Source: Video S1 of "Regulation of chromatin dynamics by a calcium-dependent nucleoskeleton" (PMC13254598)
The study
The authors use cultured cell lines to ask how calcium signalling inside the nucleus relates to nuclear actin, the motor protein MYH9 (nonmuscle myosin IIA) and chromatin.

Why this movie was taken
It is part of the live imaging of nuclear actin in human U2OS cells given an agent that raises calcium. The cells stably express the nuclear actin chromobody (nAC), an anti-actin nanobody fused to GFP and carrying a nuclear localization signal, so it reports actin in the nucleus. It is shown in greyscale, as a single panel, with no other marker. The supplement says the stimulus was FBS (serum, 20% in the paper) or ionomycin (a calcium ionophore, 2 µM). The main text cites the video beside ionomycin, but no label in the first and last frames confirms which was used, or when it was added. No clock or scale bar is visible in those frames, and the frame interval is not stated. The file has 1891 frames but only about 85 distinct images, so many are repeats.

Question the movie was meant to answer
Does the distribution of the nuclear actin probe change over the recording, and if so, when and where in the nucleus?

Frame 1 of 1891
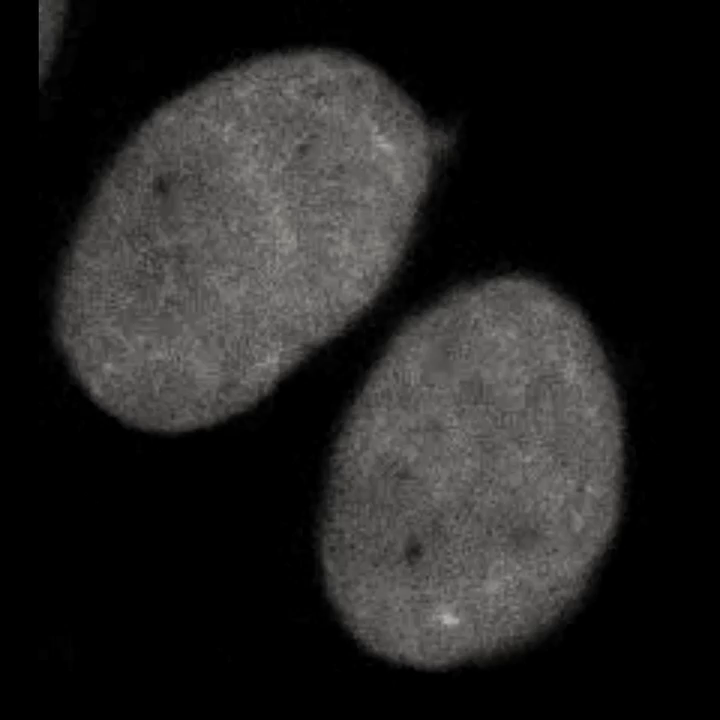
These U2OS nuclei hold a pool of actin that, as known from other work, is largely monomeric at rest: importin-9 brings it in (whether cofilin helps is now disputed, PMC12485787), and exportin-6 removes it with profilin (PMC6694222). The pool can polymerise when formins are activated. In other cells, serum triggers brief mDia-dependent filaments that release MRTF-A to drive SRF genes, while a calcium rise triggers rapid, transient assembly that needs INF2 and starts at the inner nuclear membrane (PMC6872576). The experiment asks whether the calcium-raising agent moves this actin from a dispersed into an assembled state.

For now the actin appears mainly unassembled. The chromobody fills both complete nuclei almost evenly, with fine mottling and no filament network or continuous rim. Because the nanobody is itself held in the nucleus by its localization signal, even filling shows free probe as well as probe on monomers, and cannot separate them. A few small dim areas exclude it, probably parts of nucleoli or dense chromatin. Each nucleus also has a compact bright focus, short and streak-like in one, near its edge; these could be small pre-existing actin assemblies or probe clusters. A faint tuft projects beyond one nucleus, perhaps a bleb or probe outside the envelope. Whether the stimulus has already been added is unknown.

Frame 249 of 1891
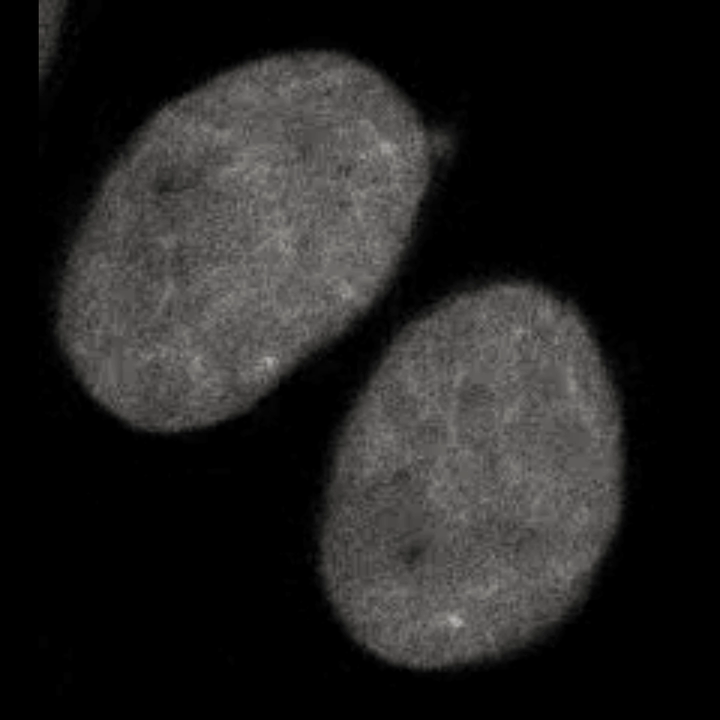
Most of the nuclear actin probe stays dispersed, so neither nucleus has yet mounted a strong assembly response, though there is a tentative drift toward local enrichment near the edge. The focus in the lower nucleus and the one beside the tuft in its neighbour persist with only small shifts. This argues against noise and fits small, lasting actin assemblies or probe clusters. A second spot, at the upper nucleus's margin facing the gap between the cells, was diffuse at the start and is now more compact. A faint streak inside the lower nucleus's outer edge also becomes somewhat clearer in the later part of the interval.

If real, these changes could reflect formin-driven nucleation near the envelope, but slight drift in focus or chromatin movement could sharpen them too. The interior mottling and pale, probe-poor patches also look slightly more distinct, but they vary from image to image, so I would not call that redistribution yet. Both nuclei keep nearly the same outline, and the tuft remains.

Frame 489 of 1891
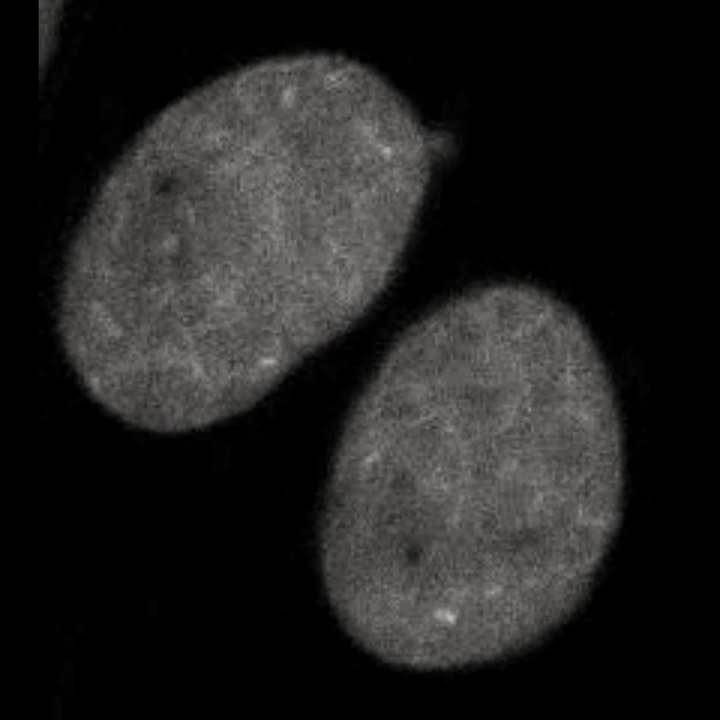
The nuclear actin remains mostly dispersed, but both nuclei may be starting to assemble more of it at their periphery. In the upper nucleus the focus beside the tuft draws out into a short streak roughly along the envelope, visible in several successive images, before looking more punctate again. That shape favours a short filament or bundle over a point-like probe cluster, though tilting or a shift in focus could also change its apparent length.

Over the last few images of the interval, bright patches appear together in this nucleus: two beneath its far upper margin, at least one of them at a site that had flickered before, and fainter ones toward the opposite side. Calcium-activated formin nucleation could produce such scattered sites, but their late appearance needs confirmation, as a small change in focal plane might reveal existing structures.

The lower nucleus keeps its basal focus, with a weaker spot nearby, and gains a new site: on its flank facing the neighbour, a diffuse brightening roughly doubles in contrast and condenses into a spot by the end. The edge streak I noted there earlier flickers without a clear trend. Both nuclear edges also become slightly sharper, so some of the gain in detail may come from a small change of focus or nuclear shape rather than from new filaments.

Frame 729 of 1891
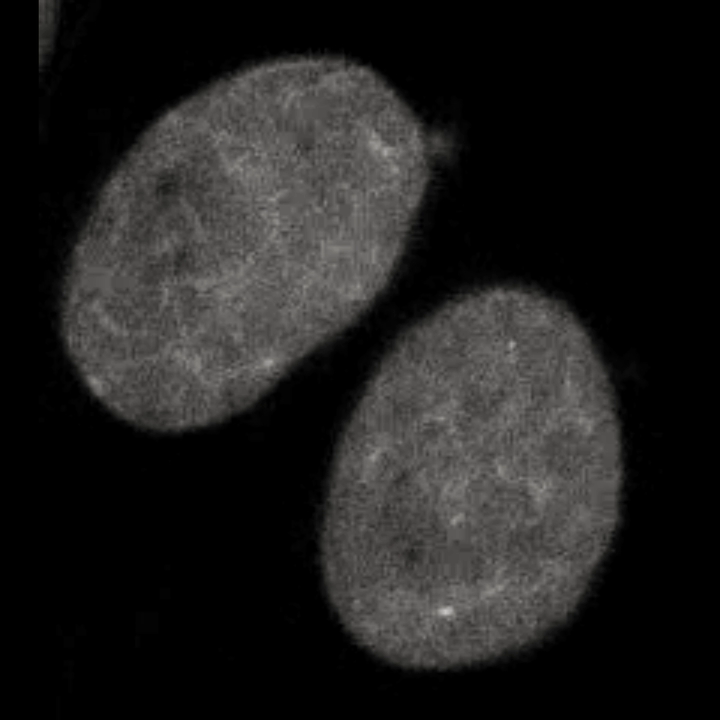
Nuclear actin now seems to be shifting modestly from a dispersed toward a more filament-like state, although most of the probe is still diffuse. The clearest case is the assembly beside the tuft. It reads as a short streak in nearly every image of this interval instead of reverting to a dot, which strengthens the case for a short bundle near the envelope. The two patches beneath the upper margin rise and fall from image to image and are weak by the end, which fits an unsteady site of assembly rather than one brief event.

A thin strand also becomes established beside the probe-poor, probably nucleolar, region of the upper nucleus. It is recognisable by the middle of the interval and keeps its place and orientation to the end. In the lower nucleus, the basal focus persists, and the weaker signal beside it draws into a faint line. The spot on the side facing its neighbour brightens further and lengthens.

Formin-driven assembly could explain this, but so could probe filling the channels between chromatin domains. Both nuclear edges continue to sharpen, so a change of focus or steeper nuclear walls may contribute. The upper nucleus's edge now outshines the adjacent interior along about a fifth of its length, but no continuous rim has formed.

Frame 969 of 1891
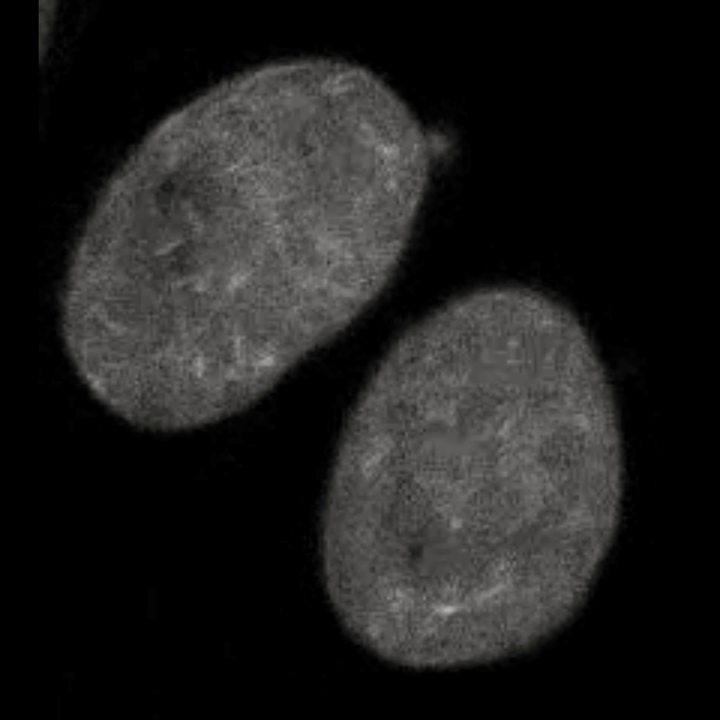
Both nuclei now hold more short, filament-like actin assemblies, although most of the probe remains diffuse. In the lower nucleus, the basal focus and the faint line beside it join into a shallow arc that persists through the second half of the interval. This favours elongation or bundling of filaments over a static probe cluster. A small bright spot also keeps its place near this nucleus's centre, beside the probe-poor area.

In the upper nucleus, short rods gather near the margin facing its neighbour, gradually at first and most clearly at the end. The streak beneath the far upper margin is again clear from midway, so that site may assemble repeatedly or move through focus. The streak beside the tuft persists but ends more broken and punctate.

The thin strand beside the probe-poor, probably nucleolar, region stays recognisable through most of the interval, and a second one at a different angle crosses the region only at the end, so that one needs confirmation. Several sites strengthening in both nuclei fits gradual formin-driven assembly, but a shared change of focus remains possible, and with the time of addition unknown, I cannot tie it to the stimulus.

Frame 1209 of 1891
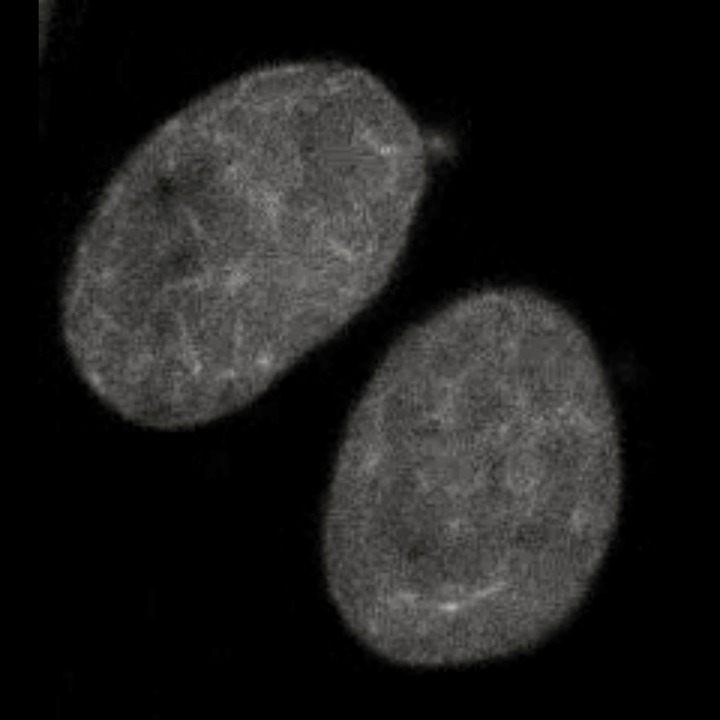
The nuclear actin continues to organise into filaments, now extending into the interior as well as along the periphery, though most of the probe stays diffuse. In the upper nucleus, the second strand I left unconfirmed in the probe-poor region was short-lived. The older strand there outlasts it, growing clearer through the interval, and a line later forms along that region's lower edge. The rods near the margin facing the neighbour lengthen inward, most clearly at the end, and the streak beside the tuft looks continuous again.

In the lower nucleus, the basal arc holds its place and sharpens into a nearly unbroken line, while the spot on the side facing its neighbour fades. Stable and remodelling structures together fit formin-driven elongation, with bundling probably sustaining the arc, and make uniform focal drift a weaker explanation, though local tilt remains possible. The strands border probe-poor areas, so chromatin or nucleoli may guide where filaments grow.

Neither nucleus forms a continuous actin rim, but the upper nucleus's edge is now brighter than the adjacent interior along about a quarter to a third of its length. Both nuclei have also been contracting slowly: since the start the upper outline has lost about 6% of its area and the lower about 2%.

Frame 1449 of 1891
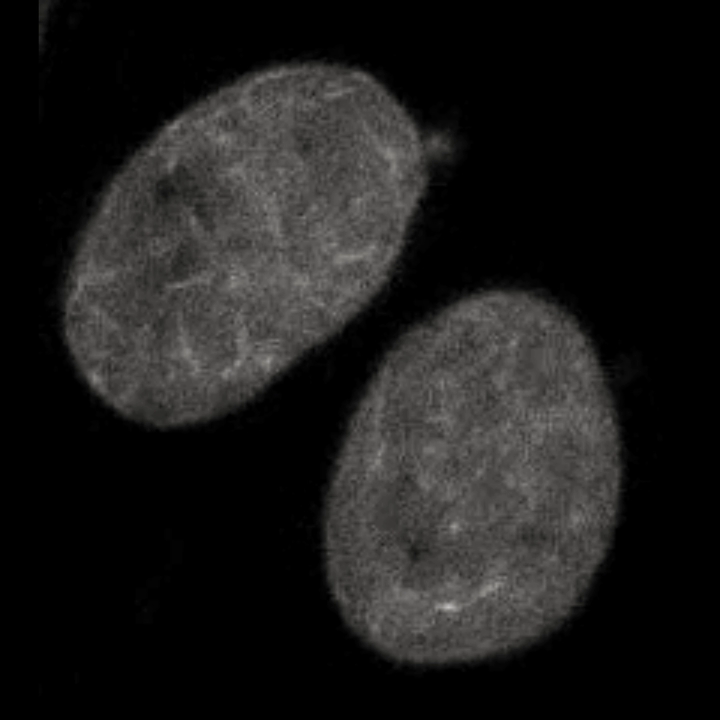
Both nuclei keep building and remodelling filaments, the upper one more visibly. In the upper nucleus, the strand in the probe-poor region and the line along its lower edge now persist almost throughout, so these look like stabilised, perhaps bundled filaments. On the flank facing the neighbour, a faint oblique streak gives way to a clearer one at a different angle in the second half, either by reorientation or by replacement. The assembly beside the tuft loses its bright spot and thins into a longer line following the envelope, and a diffuse central band narrows toward a strand late on.

In the lower nucleus, one end of the basal arc fades, leaving a bright focus and a separate streak that itself strengthens a little, which suggests local disassembly or tilt out of focus. Near the outer flank a new focus becomes recognisable from about a third of the way through the interval, fitting local nucleation. The spot facing the neighbour, which I described as fading, weakens again late on and ends as a short line. Losses and gains at neighbouring sites of the same nucleus argue against shared focal drift as the whole cause, and the nuclear edges now sharpen very little. Most probe remains diffuse.

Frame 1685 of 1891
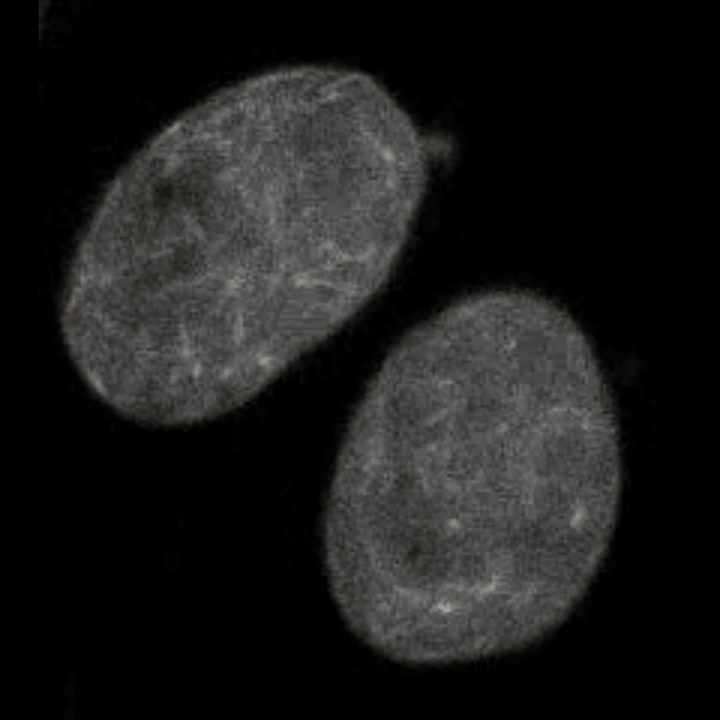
Nuclear actin keeps assembling, but by adding and replacing short filaments rather than building one growing network; most probe remains diffuse. On the upper nucleus's flank facing its neighbour, the oblique streak becomes a kinked, branched-looking line, and a second strand emerges beside it midway and persists. Meanwhile, the line below the probe-poor region weakens by the end, so the stability I assigned it was only temporary. This nucleus's edge is now brighter than the adjacent interior along roughly a third to two fifths of its length, still without forming a continuous rim.

In the lower nucleus, the focus near the outer flank, already faintly present, roughly doubles in contrast, peaks midway and then declines by the end, fitting local growth followed by disassembly or loss from focus. The basal arc becomes somewhat dimmer and more fragmented, although a faint extension curves around the probe-poor area; the line facing the neighbour fades.

Gains and losses within the same nucleus favour turnover, probably formin-driven growth balanced by severing or disassembly, over uniform focal drift. The upper outline becomes slightly more angular beside the far-margin streak, but whether actin deforms the envelope is untested here. Both nuclei go on contracting slowly, the upper outline having lost about 8% of its starting area and the lower about 4 to 5%.

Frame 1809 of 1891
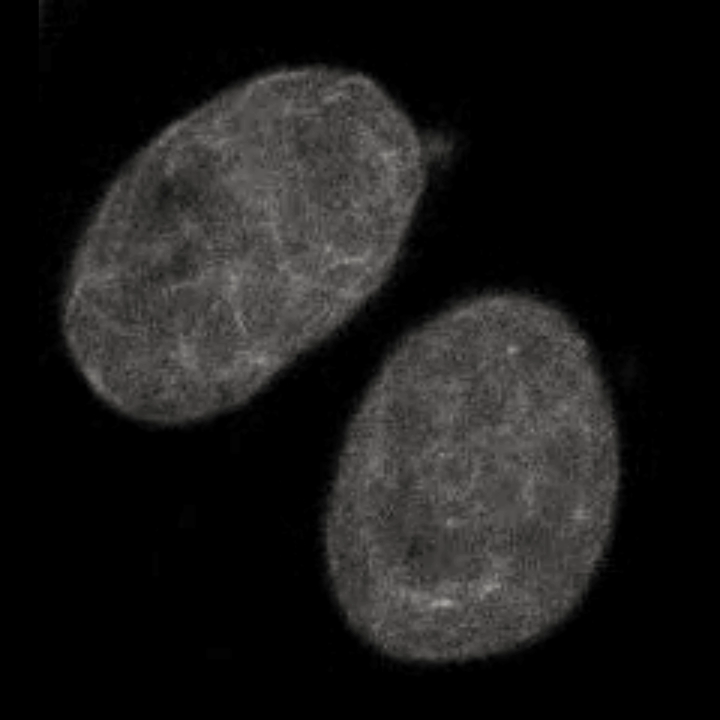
The nuclear actin network is now turning over without a clear net gain, and most of the probe stays diffuse. On the upper nucleus's flank facing its neighbour, the kinked line persists, but the second strand beside it fades by midway, so the persistence I described was brief. Deeper in, a short rod thins, tilts and lengthens at the end toward a small bright node, while the central band narrows into a fine strand late on. The line below the probe-poor region recovers early and remains faintly visible. Beside the tuft, the streak breaks up only at the end.

In the lower nucleus, the outer-flank focus stays well below its earlier peak, so its growth was transient, while the basal arc holds as a focus and line. A small spot sharpens near the pole facing away from the arc.

Short-lived strands beside longer-lived ones fit continued polymerisation balanced by disassembly, with bundling probably protecting some, although strands tilting through the focal plane would look similar.

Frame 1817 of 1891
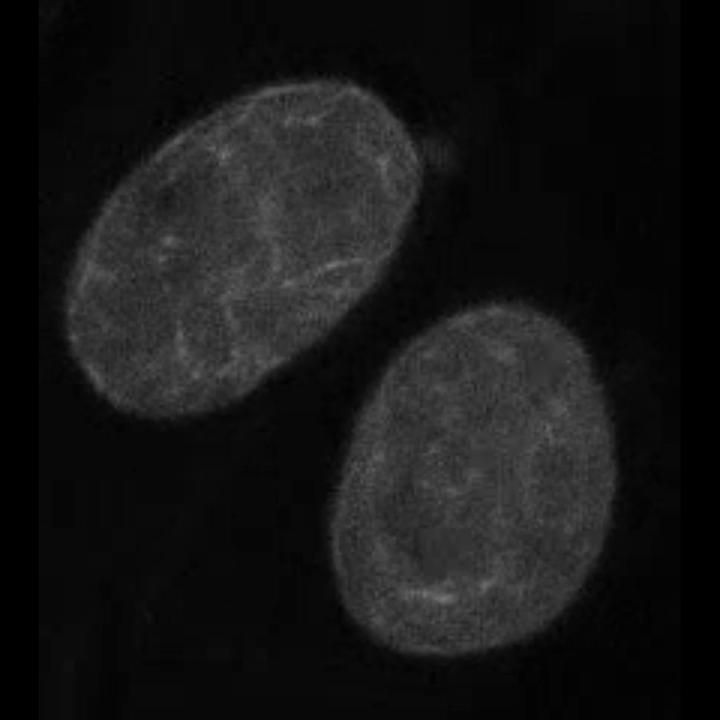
Both nuclei change together within a single image step, and the background is lifted off black at the same moment, so this is a join to images with other brightness settings, most likely recorded later, and not a burst of actin assembly. The dimming therefore does not show loss of actin or conversion of monomer into filament.

The nuclei themselves are smaller after the join. Each outline has lost about 6 to 7% of its area, and internal landmarks sit closer together to about the same degree, while the distance between the two nuclei is unchanged. That rules out a change of magnification, and a refocus alone would not draw landmarks together. The slow contraction seen before probably continued through an unrecorded gap, though a tilted or different optical section may add to the altered detail.

Some assemblies span the break. The lower nucleus keeps its basal focus and line but loses its long-lasting central spot, and in the upper nucleus the kinked flank line is now a longer, smoother arc reaching inward, probably the same bundle remodelled or seen more fully. The strand in the upper nucleus's probe-poor region is gone; the paired foci there and the bright node under its far margin may be new or newly in focus. The edge of the upper nucleus now stands out along about half its length, still not a uniform rim.

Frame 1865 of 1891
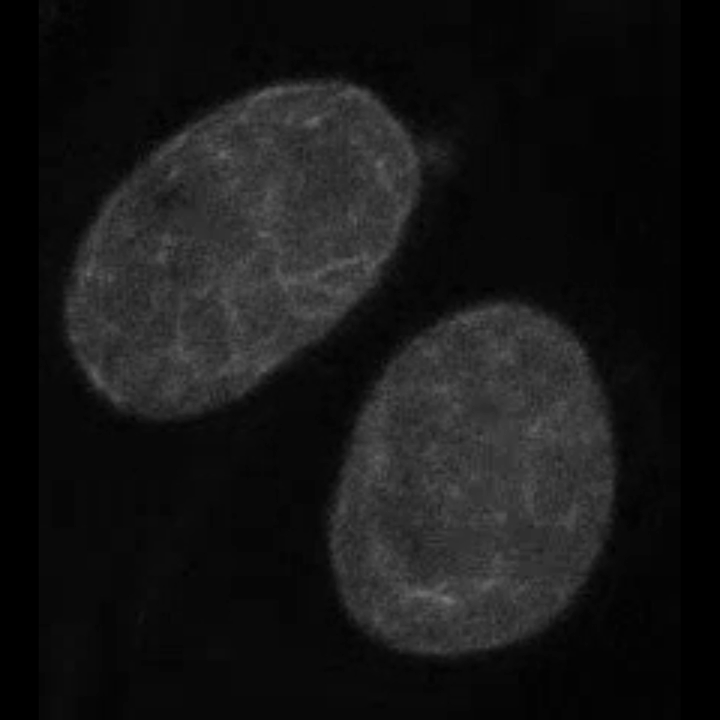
Both nuclei keep their smaller outlines and dimmer diffuse probe. Only three distinct images follow the join, too few to say whether contraction has stopped: the small further loss of area, about 0.2 to 0.3%, is what the earlier slow rate would give. There is no sudden collapse, and within this short stretch actin is still being remodelled.

The clearest case is the flank bundle in the upper nucleus. Its smooth arc opens into a narrow loop of two strands near the envelope, then ends as a straighter line that bends at its inner end to meet a strand running deeper, with a faint branch below. Filaments splaying and re-bundling could do this, perhaps under myosin pull, though no motor is labelled here and tilt could mimic it. Meanwhile, the paired foci in the probe-poor region and the node under the far margin weaken, so they were not the start of steady growth.

The upper nucleus's edge stays outlined over about half its length, which fits actin gathered near the envelope but could also come from the steeper edge of a contracted nucleus. In the lower nucleus, the basal line persists and becomes slightly kinked, while a faint central ring, perhaps around a nucleolus, fades by the end. Most probe remains diffuse, with no sign of a synchronised assembly burst.

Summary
In both nuclei, actin appears to move modestly from a mostly dispersed pool toward scattered filament-like assemblies, while the nuclei slowly contract. From other work, importin-9 and exportin-6 maintain this pool, and calcium or serum can activate formins to polymerise it; none of these is labelled here. With no clock, I time events by frame.

At frame 1 the chromobody is nearly even, apart from a few foci. By 729 the streak beside the tuft has lengthened, a strand lies beside the upper nucleus's probe-poor region, and the lower nucleus has a new spot facing its neighbour. By 969–1209 the basal focus has extended into an arc, and more rods and strands cross the upper nucleus. From 1449 to 1809, gains and losses coexist: the basal arc fragments, an outer-flank focus peaks near 1597 and declines, and the upper flank line kinks and remodels, with no net gain at the end. This fits polymerisation balanced by disassembly, with bundling probably preserving some structures. At 1817 the movie joins images with other brightness settings, probably after a time gap. By 1865 the flank bundle is longer and bent. Most probe stays diffuse throughout.

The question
Partly. The probe does redistribute, gradually and in both nuclei: repeatable fine-structure contrast rises by about two thirds from the start to around 1600, more than the roughly 20% growth in image noise. Assemblies lie beneath the envelope and around or across probe-poor regions. The upper nucleus's edge outshines the adjacent interior along none of its length at first, about a quarter by 1061–1209, two fifths by 1597 and half after 1817, but never as a uniform rim. Both nuclear edges also sharpen by about 30%, mostly before 1061, so a change of focus or of nuclear shape could explain much of the early gain in contrast. It does not explain different behaviour at neighbouring sites.

No rapid rise and fall is seen. In fibroblasts given another calcium ionophore, filaments grow from the inner nuclear membrane and dissolve within minutes (PMC6872576, PMC11549082), but without a clock I cannot compare speeds. The movie cannot show that the stimulus caused the change, because its identity and timing are unknown and there is no untreated control; light-induced stress is an alternative, since DNA damage also induces nuclear filaments (PMC4577826). Nor can it separate free from actin-bound probe.

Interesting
First, the nuclei contract. By 1809 the upper outline has lost about 9% of its area and the lower about 5–6%. Internal landmarks draw together too. Both lose a further 6–7% across the join while their separation is unchanged, so this is not magnification. Confidence is moderate to high for in-plane contraction, low for volume loss, since nuclei rounding up would look alike. Z-stacks with a lamin marker and vehicle controls would test it.

Second, the basal assembly keeps its site while nearby strands come and go, suggesting a protected bundle or an envelope-anchored nucleation site. Confidence is moderate for persistence, low for mechanism. Photobleaching recovery, formin inhibition and crosslinker imaging would separate these.

Third, strands repeatedly border or cross probe-poor areas in the upper nucleus; one lasts from about 637 to the join. Nucleoli or dense chromatin may guide filaments, or probe may simply fill channels between domains. Confidence is low to moderate. Co-imaging DNA and a nucleolar marker, with a non-binding nuclear GFP and a nuclear polymerisation-defective actin mutant, would distinguish them.

